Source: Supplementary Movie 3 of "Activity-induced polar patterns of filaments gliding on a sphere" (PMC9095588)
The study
The authors enclose short actin filaments and myosin motor fragments (biotinylated heavy meromyosin, from rabbit skeletal muscle) in giant lipid vesicles. Motors are anchored to the inner membrane leaflet through streptavidin, PEG pushes filaments onto the membrane, and ATP with a regeneration system powers gliding. They ask how a closed, curved surface affects collective filament motion.

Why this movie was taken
It is one of several time series of single vesicles at different actin concentrations, here 150 nM, used to follow moving filaments and groups of filaments. There are no living cells. Actin is labelled with Alexa Fluor 488 phalloidin and shown in false colour (dark purple low, orange-yellow high); motors and membrane are not labelled. Single panel; the matching figure uses z-projections of confocal stacks, so near and far sides of the sphere may overlap. The printed clock runs from 00:00:00 to 01:26:56, apparently h:min:s, about 1 min per frame. Scale bar 10 µm.

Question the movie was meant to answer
How do actin filaments on the inner vesicle surface move and arrange themselves over time, and what happens when groups of them meet?

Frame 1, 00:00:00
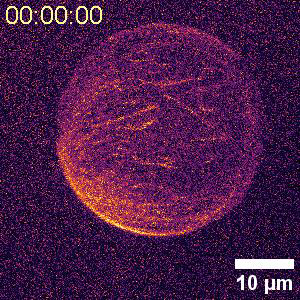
This giant lipid vesicle, about 35 µm across, is a closed motility assay: myosin fragments anchored to its inner leaflet propel phalloidin-stabilised actin, while PEG crowding keeps the filaments against the membrane. Heavy meromyosin has two heads but lacks the tail needed to build bipolar thick filaments. In ordinary gliding assays its heads step toward the barbed end, so each filament slides pointed end first. Here the anchors sit in lipid, so some force is probably lost as motors slip through the membrane. Filaments that collide can align, helped by crowding, and with no boundary to leave by, they must keep meeting. A sphere also cannot carry one continuous direction field without defects. The experiment asks what collective order results.

At the start, actin already lies on the membrane and is unevenly shared. It is concentrated in a broad patch along one lower flank, an asymmetry that viewing the membrane edge-on would not produce by itself. Elsewhere, sparse streaks several micrometres long, probably single filaments or small bundles, often run roughly parallel to their neighbours, although a few cross at angles. Those crossings may be filaments on opposite sides of the vesicle, if this is a projection. The patch suggests that grouping began before recording, but one frame cannot show motion or polarity.

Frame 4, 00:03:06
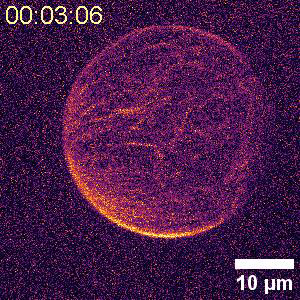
The sparse filaments are rearranging over the membrane while the actin-rich region stays in place. The streaks seen at the start have gone from their original positions, and others now lie at different places and angles, including one about 5 µm long with a bent end. The pattern differs at every one-minute sample, so no streak can be followed with confidence, and neither speed nor polarity can be read. Rigid rotation of the vesicle is unlikely because it should carry the patch along too. Myosin-driven gliding is the likely cause, although diffusion on the fluid lipid and changes in focus could contribute.

The patch remains along the same lower flank, with its brightest part at the margin. Its inner portion looks somewhat fainter, which could be slight redistribution, bleaching or focus. Its filaments may still circulate within it or exchange with the sparse population, perhaps held together by crowding. A second, much fainter band of actin has become distinct just inside the opposite margin, about 13–14 µm from the vesicle centre, with dimmer membrane beyond it. It is probably another loose group seen obliquely, so the vesicle may already hold two populations far apart. No merger of groups is resolved yet.

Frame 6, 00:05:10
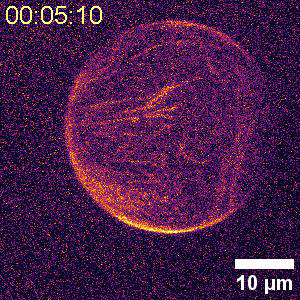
The sparse actin is becoming more ordered locally: filaments on the middle of the vesicle now form a splayed, branching array instead of scattered streaks. A minute earlier this region held several short, roughly parallel streaks. Now longer ones running in from the near flank meet at a shallow angle and spread into two or three arms, the brightest curved and about 6 µm long. Gliding filaments that collide at small angles tend to align, so this could be streams joining, or one stream splitting if the filaments travel the other way. Without polarity or finer time steps the movie does not say which, and overlap of near and far surfaces could also make a fork.

The actin-rich patch still holds the lower flank, and its inner portion is again clearly visible, so the fading I noted earlier was probably fluctuation or focus rather than loss. The faint band on the opposite side has meanwhile moved inward by about 2 µm and now stands about 12 µm from the vesicle centre, with actin-poor membrane behind it. Since the patch has not moved with it, rigid rotation of the vesicle is an unlikely cause; the band is probably a collective stream that is being displaced sideways as its filaments glide.

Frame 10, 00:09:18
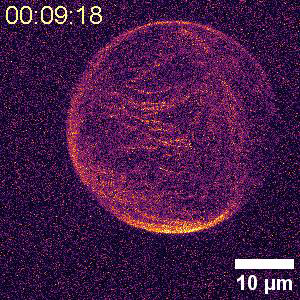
The sparse filaments keep a shared axis while the individual streams turn over. The forked array was transient: it had changed shape a minute later, then gave way to a tight cluster of crossing streaks and next to longer, curved streams, one about 10 µm long. Now many short, roughly parallel streaks lie side by side across the middle of the vesicle, mostly along the direction seen in the preceding minutes. Persistent orientation with changing positions suggests a population of gliding filaments that probably align on collision and separate again, rather than one fixed bundle. Filaments could be running both ways along this axis; polarity remains hidden. The crossings may be true encounters or overlap of near and far surfaces, so no merger can be claimed.

The opposite band is now a long, curved belt about 10 µm from the vesicle centre, still advancing toward the sparse central filaments and leaving a dim cap behind it. It lies almost at right angles to the central streaks. The dense patch persists, but its brightest actin now forms a broader band around the bottom margin, while the flank beside it is dimmer. This may be slow migration or spreading of the patch, although slight vesicle rotation or focus drift could produce the same shift.

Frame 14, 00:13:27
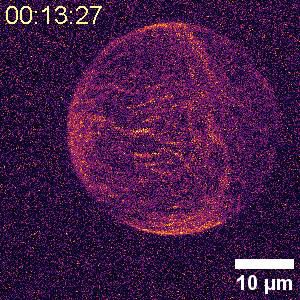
The actin-rich zone is breaking up and redistributing around the membrane. Its brightest part moved along the bottom margin toward the far flank over the first three minutes, and has now dimmed and spread inward. The original lower flank thinned, while a separate broad patch built up at mid-height on that same side, with faint streaks reaching from it toward the centre. Rigid rotation would not easily open this gap, so collective gliding of loosely associated filaments is more likely, though bleaching and focus may contribute to the dimming. The zone is therefore less stationary than my early notes suggested.

The belt on the opposite side has become brighter and has moved in to about 6 µm from the vesicle centre, having started close to the far margin. It runs from the top down to the bottom patch and borders an actin-poor cap. Allowing for the curve of the membrane, it has advanced at roughly 0.6 µm per minute. Its filaments seem to lie along its length, so this sideways travel is not plain gliding; filaments may join on one side and leave on the other, or curve as they go. The mid-height patch is starting to move the opposite way, so the two groups are converging.

The central streaks kept their common axis while changing from a zigzag of crossing streaks to separate, near-parallel ones within a minute. Such encounters, if real, did not leave a lasting bundle.

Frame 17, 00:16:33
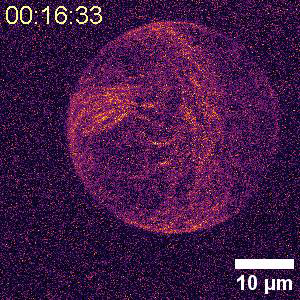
The mid-height actin group is now an aligned stream moving toward the belt: its filaments share an axis closely enough to show as a fan of near-parallel streaks, about 10 µm long, narrowing toward the vesicle centre. It was a diffuse patch against the flank, then brightened and extended inward over the last two minutes, gaining a sharp lower edge. Gliding with alignment on collision, helped by PEG crowding, would produce this. Its inner edge advanced about 6 µm in three minutes, or about 7 µm along the curved membrane, close to 2 µm per minute or 40 nm/s. Heavy meromyosin on glass can move filaments at 5–8 µm/s [PMC7948409], so motors may slip in the lipid, or filaments may circulate through the group between samples. The fan's shape does not show its polarity.

The belt remains some 5–6 µm on the other side of the centre, broad and continuous from the top to the lower side, while the bottom margin has dimmed. Actin may be feeding into the belt, but that transfer is unresolved. The two groups approach from opposite sides, which rotation of the whole vesicle would not do, and their filaments lie almost at right angles. They cannot combine without one or both turning. Only sparse streaks, one curved, lie between them, and they have not visibly met.

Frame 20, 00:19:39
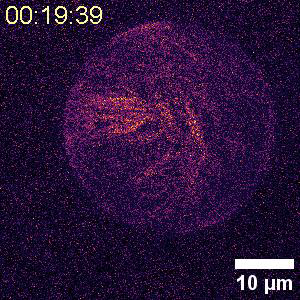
The two actin groups are now meeting. Within a minute, long curved streams spanned the gap between the fan and the belt. Their shapes then changed, but actin still bridges the gap as the fan's inner end crowds up to the belt, having advanced another 4 µm. The groups meet at nearly a right angle, and several streams bend along the belt where they reach it, as expected if gliding filaments turn and align on contact rather than stop. The filament direction now turns through half a turn around the fan's tip, the pattern of a +1/2 orientational defect: a parallel tail with a bent cap. Filaments could equally be peeling off the belt into the fan, and near–far overlap could mimic part of the junction.

The lower belt also gave rise to oblique, arcing streams toward the vesicle centre, of which a fainter set remains. The belt's upper and lower reaches look faded, leaving a short, narrow bright segment beside the fan. The empty background outside the vesicle dropped by more than a third in this same sample, and the whole rim dimmed with it. The fading is therefore largely an imaging or display change and not evidence that actin left the membrane.

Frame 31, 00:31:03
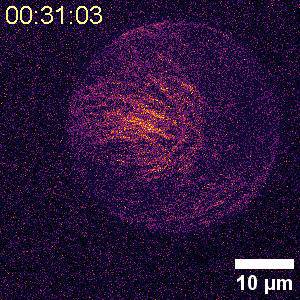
The fan and belt are in contact but have not yet become one aligned stream: a +1/2 defect sits where their directions clash. Filaments run straight along the fan, and the belt has become arcs that wrap around the fan's inner end from both sides, clearest a minute ago, giving the U-shaped cap of such a defect. Alignment on collision, plus the cost of bending filaments sharply, probably makes incoming streams turn gradually instead of crossing. Near–far overlap is unlikely to make so stable a pattern, which has stayed near the vesicle centre since the groups met.

The fan's inner edge gained about 3–4 µm within two minutes of contact and then almost stopped, moving only about 1 µm in the following nine minutes. Its individual streaks nevertheless kept changing. So the front is held up at the mismatch while filaments probably still glide and turn within it, although the motion itself is unresolved. The fan's tip now slopes toward the lower far side, away from the axis of its base, an early sign that the fan is turning. Circulation and polarity stay hidden.

Separately, oblique, near-parallel streaks have gathered near the lower far margin, where actin was sparse, and have persisted for several minutes. This looks like a second aligned group, though near–far overlap could contribute. Its source is unclear, and it remains separated from the main domain by dimmer membrane.

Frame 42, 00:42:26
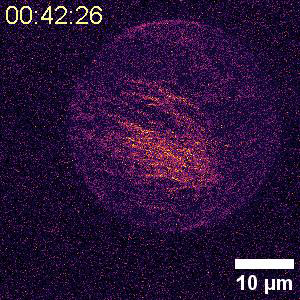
The mismatch between the two groups has resolved, and their filaments now form one aligned stream. The U-shaped bend at the fan's tip persisted for about four minutes, drifting a few micrometres toward the lower side, and was lost at about 00:36. Since then the filament direction has varied only gently across the contact instead of turning through half a turn. Filaments in the fan tilted about 20° toward the lower far side, while the arcs that crossed its front opened out, so both groups probably turned until they lay side by side. This is a completed merger, about a quarter of an hour after first contact.

The joined domain is drifting as a group. Its dense core shifted about 7 µm, away from the original flank and toward the lower far side, mostly gradually over 11 minutes, and the stalled front moves again, having gained 4–5 µm. Slow vesicle rotation could contribute to the drift, but not easily to the change in filament pattern. Streaks still change between samples, so filaments probably keep gliding within it.

On the upper side, remnants of the arcs left an actin-poor gap in the last few minutes, with a thin curved arm that appears to rejoin the core at its far end. Streams may be splitting there or converging; without polarity, either is possible. The group near the lower far margin brightened intermittently as an arc and is now diffuse; the core has come closer, but a second merger is not resolved.

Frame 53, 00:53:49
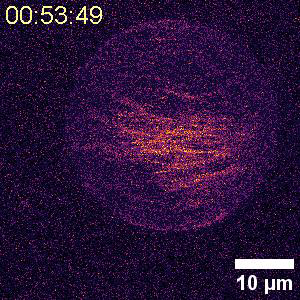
The merged domain is straightening and spreading into the actin-poor far side. Its leading edge advanced another 4–5 µm toward the far flank, and actin there roughly doubled while the original flank thinned, so net movement continues even though the centre of the core shifted only about 2 µm. With the mismatch gone, the stream probably has no crossing group to hold it back.

Its main axis, which sloped about 19° down toward the lower far side, has swung to lie nearly straight across the vesicle. Streaks leaned this way within about five minutes, the group then looked more diffuse, and it has now tightened into a band about 18–20 µm long with almost all of its filaments parallel. Its original-flank end still slopes down while some streams at the lower far end curve upward, so the filament field is slightly bowed. Rigid vesicle rotation should turn everything equally and would not lengthen the band, so local realignment of gliding filaments is more likely, though near–far overlap could add to the bow.

The actin-poor gap closed within two minutes as streaks filled it, so the thin arm was transient, not a lasting split. The lower curved stream, over 10 µm long, could include actin from the second group, but no merger of that group was seen.

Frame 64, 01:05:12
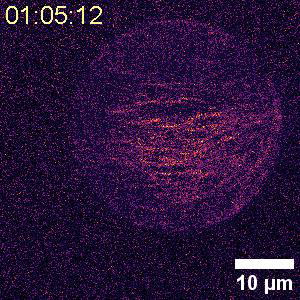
The domain is keeping its orientation but loosening: its filaments still lie nearly straight across the vesicle, as they did 11 minutes ago, but now as separate streaks spread over a broader area instead of a compact band. The realignment has therefore held, even though individual streaks keep changing between samples. Neighbour alignment probably maintains the shared axis while filaments glide through, perhaps in both directions. Continued turnover this late suggests that the motors still have ATP, although diffusion could add to it.

The spread toward the far flank has continued. The share of actin near that margin rose by about half, mostly from the first few minutes onward, and faint arcs now curve upward and follow the margin there. Streams probably leave the core and bend around the sphere, strengthening the bowed field. A small vesicle shift or near–far overlap could contribute, and the transfer itself is not resolved. Spreading may explain part of the core's dimming; bleaching could explain the rest.

An actin-poor gap has reopened beneath an arched stream on the upper side, so such splits seem to recur without separating the domain.

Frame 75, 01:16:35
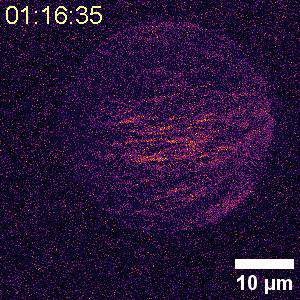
The domain has kept a lasting alignment while its filaments turn over and its actin goes on shifting toward the far flank. Its axis has stayed nearly straight across the vesicle, now tilting about 9° up toward the far flank, while individual streaks brighten, vanish and reappear between samples. The core's position relative to the vesicle fluctuates by 1–2 µm with, on average, a small shift toward the far flank, and the share of actin along that margin has grown by about a fifth. Migration has slowed but not ended. The upper gap filled within about two minutes, as earlier ones did.

Below the core, a sparser set of oblique streaks became distinct from about five minutes in and rises toward the far flank, where actin forms a broad, diffuse margin band. Together they form a curved field that probably follows the sphere, perhaps one wide belt seen obliquely. A closed belt would let filaments circulate without meeting an edge, leaving weakly ordered caps on either side. Closure, circulation and polarity remain unshown, and near–far overlap could contribute. Continued rearrangement argues against a static, ATP-depleted array, although diffusion could account for some of it.

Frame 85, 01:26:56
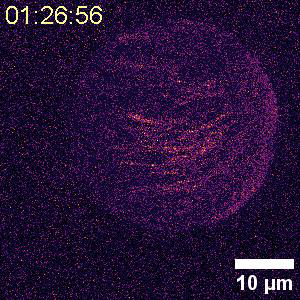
The aligned domain is bending rather than keeping the straight axis I described as settled: filaments near the original flank now slope down toward the centre, while those on the far side rise, forming a shallow U about 18 µm wide. Streams were still nearly straight three minutes in. Curved ones appeared from about five minutes, and the bow has persisted while individual streaks kept changing. Rigid vesicle rotation could tilt a curved belt into view, but would not readily explain that turnover. Gliding filaments probably follow their neighbours into a new, curved path.

The arcs roughly nest inside the actin band along the far margin, which now reaches higher. That fits a wide belt or swirl around an actin-poor upper region, though near–far overlap of two oblique streams could also produce a U. Sparse streaks near the top hint that this region is not empty.

Over the movie, groups that met merged into a domain that kept drifting and reorienting rather than freezing. Polarity and circulation remain unresolved.

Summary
Myosin heads anchored to the inner leaflet probably propel actin along the membrane. PEG crowding keeps the filaments there, so they meet repeatedly on a surface without edges. At 00:00:00 actin is concentrated on one lower flank, with sparse streaks elsewhere that differ at every sample. A faint belt, distinct just inside the opposite margin by 00:03:06, moves steadily inward, while the dense zone breaks up by 00:13:27 and an aligned fan advances toward the belt from the other side. They meet at about 00:19:39, nearly at right angles. A +1/2 orientational defect, a parallel tail capped by U-shaped arcs, holds at the contact until about 00:36 and then disappears as the filaments become one aligned stream. By 00:42:26 that domain has drifted about 7 µm. By 00:53:49 it has straightened by about 18° and spread into the actin-poor far side, where actin keeps accumulating. It loosens by 01:05:12 and bends into a shallow U by 01:26:56. Alignment on collision probably sustains this order while filaments keep gliding. A brightness step at 00:19:39, focus, bleaching and near–far overlap limit what intensity and crossings can show.

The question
The movie answers this for one large encounter. Sparse streaks rearrange within a minute, while groups of near-parallel filaments last for tens of minutes, drifting and reorienting. When the two large groups met, they neither crossed nor stayed jammed. Streams bent at the contact, the fan's front stalled for about a quarter of an hour around a +1/2 defect, and the mismatch then resolved into a single stream. The clearest evidence is the sequence from 00:16:33 through 00:19:39 and 00:31:03 to 00:42:26; 00:53:49 and 01:26:56 show that the merged domain still reorganised. Smaller encounters, such as the crossings before 00:09:18, left no lasting bundle. One-minute sampling and projection hide filament paths, individual speeds, polarity and circulation.

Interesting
First, the groups move slowly. The approaching fan's edge advanced at about 2 µm per minute along the membrane, near 40 nm/s, similar to the 40–50 nm/s the authors state for a stream in another vesicle. Heavy meromyosin on glass can reach 5–8 µm/s [PMC7948409]. Similar slowness in two vesicles suggests that gliding itself is slow here, rather than that opposing flows happen to cancel, but this is not shown. Motors slipping in lipid are a candidate, although a different motor, myosin 1b, lost only about a quarter of its speed on a fluid bilayer [PMC6858320]. Faster imaging of sparsely labelled filaments, with anchors in fluid versus gelled membranes, would test it.

Second, the front stalled while the defect was present and moved again once it had gone. The timing is clear; that the mismatch caused the stall is a guess. In a companion vesicle with 300 nM actin a comparable bend was still present about 40 minutes later, so density may decide between merging and jamming. Comparing meeting angles and densities over many vesicles would test it. A sphere requires a continuous orientation field to contain defects, commonly four +1/2 defects in nematic shells [PMC5121334], but large actin-poor areas here could hide the others.

Third, actin-poor gaps opened within the domain and filled within about two minutes (around 00:42:26 and 01:05:12). Streams may split and rejoin through density fluctuations. The gaps are moderately certain, the mechanism is not; separate hemisphere imaging and ATP depletion would test it.

